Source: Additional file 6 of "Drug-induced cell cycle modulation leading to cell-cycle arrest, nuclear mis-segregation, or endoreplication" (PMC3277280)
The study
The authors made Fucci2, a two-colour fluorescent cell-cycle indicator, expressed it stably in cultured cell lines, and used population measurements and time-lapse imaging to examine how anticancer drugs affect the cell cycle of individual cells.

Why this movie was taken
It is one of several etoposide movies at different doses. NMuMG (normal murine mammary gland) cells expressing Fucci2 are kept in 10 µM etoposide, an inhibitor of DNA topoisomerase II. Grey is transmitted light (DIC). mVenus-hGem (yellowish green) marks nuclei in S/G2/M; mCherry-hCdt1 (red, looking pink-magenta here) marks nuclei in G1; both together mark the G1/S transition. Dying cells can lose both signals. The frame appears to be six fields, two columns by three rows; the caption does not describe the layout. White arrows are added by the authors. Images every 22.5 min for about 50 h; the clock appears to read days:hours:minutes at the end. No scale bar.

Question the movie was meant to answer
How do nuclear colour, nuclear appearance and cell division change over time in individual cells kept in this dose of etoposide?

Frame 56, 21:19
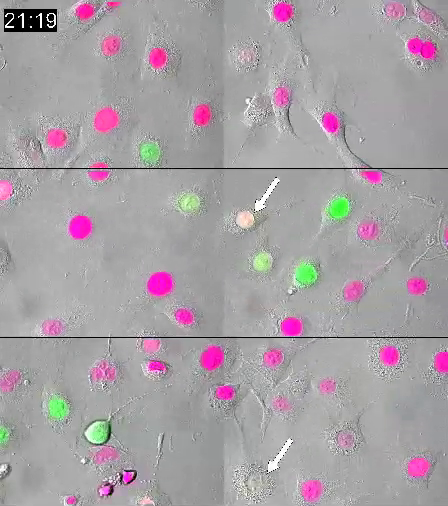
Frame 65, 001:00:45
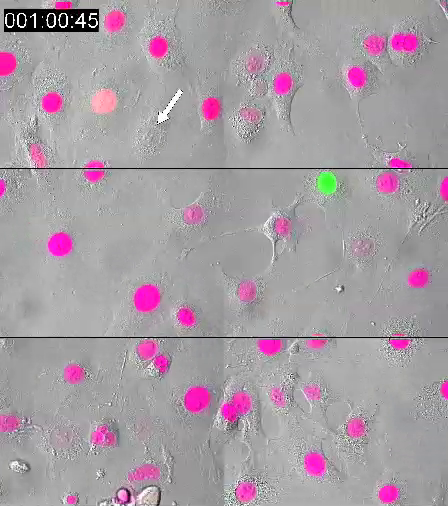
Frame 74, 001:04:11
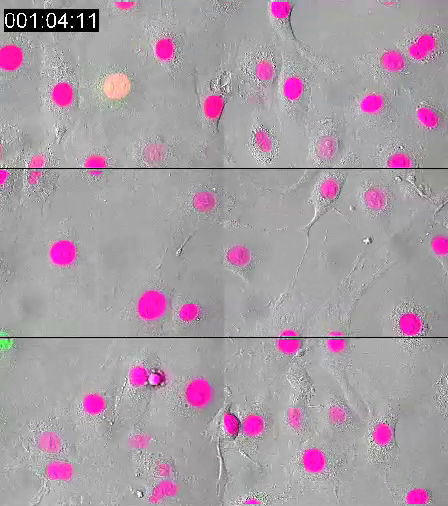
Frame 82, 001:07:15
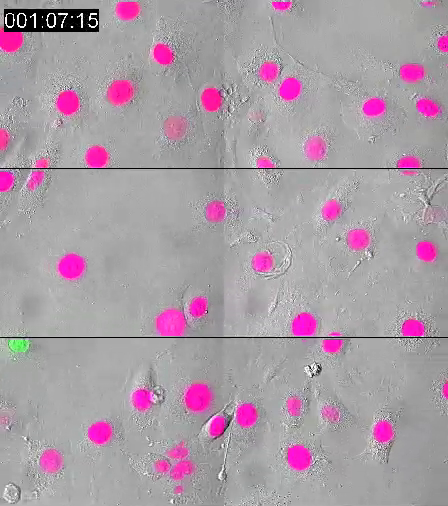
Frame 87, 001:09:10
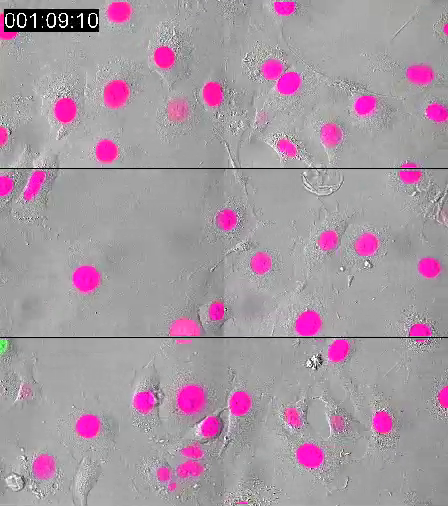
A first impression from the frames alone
Death falls mainly on products of late faulty mitoses, while traced mitosis-skipping cells survive. Most dying cells whose history could be followed trace, some only probably, to mitoses attempted after about 07:13, and death often comes many hours after the division. One dying cell was hCdt1-positive throughout its traced history. No cell followed through G2 exit without division was seen to die. Inference: skipping mitosis may protect, because it avoids breaking or mis-sorting damaged chromosomes. The reverse cause is possible: cells with weaker checkpoints may both enter mitosis and die more. Numbers are small.

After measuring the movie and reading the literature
Dying etoposide-treated cells mostly trace to late divisions
In one 50-hour movie of mouse mammary cells in etoposide, about 6 of 7 deaths whose history could be followed came from just four late divisions, while none of about 33 author-marked cells that skipped division was clearly seen to die in view, though one looked close to death at the end.

This is an association in one movie, resting on four divisions; cause and protection were not tested.

Etoposide holds these mammary cells in G2. Most then turn from green to red without dividing; a minority round up and try to divide. The first reader proposed that deaths fall on the dividers.

Traced backwards, about 6 of 7 nucleated deaths with a followed history come from four late mitoses. The clearest is a cell that rounds at frames 35-38 and gives two small pale nuclei plus a mass with no visible nucleus. Both daughters die, at frames 98-100 and 112-118, 23-28 h later. Others end at frames 50, 109 and 120, with one shared between two neighbouring late mitoses at 123-125. The seventh was red throughout. Two more deaths enter from the edges; one, with a large round nucleus, could be a skipper. Three of about seven late mitoses gave no seen death.

The authors' arrows give about 33 skip events. In a montage, about 24 can be followed to near the end and none is a clear death. Against this, one skipper is shrunken with dark inclusions at the last frame, and another probable skipper looks stressed. Exact tests give p=0.0004 for 4/7 against 0/33 and p=0.0099 if three doubtful cells are all counted as skipper deaths. They are exploratory: lists were made after looking, and arrows mark only cells that completed the change.

So the observation stands and the interpretation is partly supported. Cells with weaker checkpoints may both divide and die. Fig 6A plots more death at 30-100 uM, where mis-segregation is absent, so skipping is not protective at every dose.

The 1 uM movie has many fragmented nuclei and corpses but was not traced. Selected single skippers stay alive. Untreated cells grow to confluence without similar debris.

The paper reports both routes and a dose histogram with no death at 10 uM. Figs 2, 3 and 5 add cell counts and DNA content, not fate by route. Its death score, loss of Fucci signal, could miss corpses that stay red for hours.

Two opened papers already describe bypass versus division after DNA damage, delayed post-division death, or tolerant polyploid cells. What remains new is a small count for this line and dose. A blind lineage count across doses would settle it.

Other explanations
1. Reverse cause: weaker-checkpoint or differently damaged cells both divide and die. Not excluded. For: not testable in this movie. Against: Fig 6C shows two sisters taking different routes at 1 uM, which speaks only against a fixed inherited difference. 0.35.
2. Selection and immortal time: arrows mark only cells that completed green-to-red conversion, and about a quarter are lost before the end. For: true by design. Against: no clear death of a green interphase cell in the crops viewed, though not searched systematically. Sole cause 0.1; contributor likely.
3. Delay only: skippers may die later than 50 h. For: track 127 and a spindle cell look stressed at the end. Against: the paper states that tetraploid cells remain at 96 h. 0.15.
4. Clustering: a few bad divisions in the lower fields dominate. For: both M1 daughters count. Against: four separate mitoses, one in the upper field. Sole cause 0.15; it inflates the count.
5. Miscalled deaths: the M1 grey corpse has no nucleus and red corpses persist for hours. Changes numbers, not direction.

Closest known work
PMC11735404 (opened, passages): after irradiation, p53 wild-type cultures arrest in G0/G1 after mitotic bypass or division, and the authors distinguish immediate mitotic death from delayed lethality after at least one division. Same: bypass versus division, and delayed post-mitotic death, by live imaging. Differs: radiation and other cell lines; I saw no direct skip-versus-divide death count in the passages read.
PMC12871375 (opened, passages): genotoxic drugs send breast cancer cells either out of G2 into a polyploid state or into mitosis and slippage; polyploidy is described as protective. Same: two routes and tolerant polyploid cells. Differs: drugs, cells, no per-lineage death comparison in the passages read.
PMC7502055 (abstract only): long-term fate of etoposide micronucleated HeLa cells.
PMC12316910 (abstract only): G2 damage gives mitosis bypass and arrested tetraploid cells.
PMC8656038 (abstract only): review of mitotic catastrophe.
Left as new: only the within-movie route-by-fate count for NMuMG cells at 10 uM etoposide.

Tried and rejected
Automatic tracking broke in pale cells, so deaths were traced by eye. Counting every grey body as a dead cell was rejected: the M1 mass has no nucleus, and debris at f93-94 appears without a local nucleus being lost. A swap between the spindle-shaped cell and the M2 daughter was checked at f86-96; none seen. Automatic skip links were re-examined: several duplicates, lost links and merges, so about 24, not 33, count as followed. The large right-edge nucleus could not be assigned. 1 uM lineages were not traced. Survival curves and a blind recount were not done. Forced mitosis or forced skipping cannot be tested from these files.

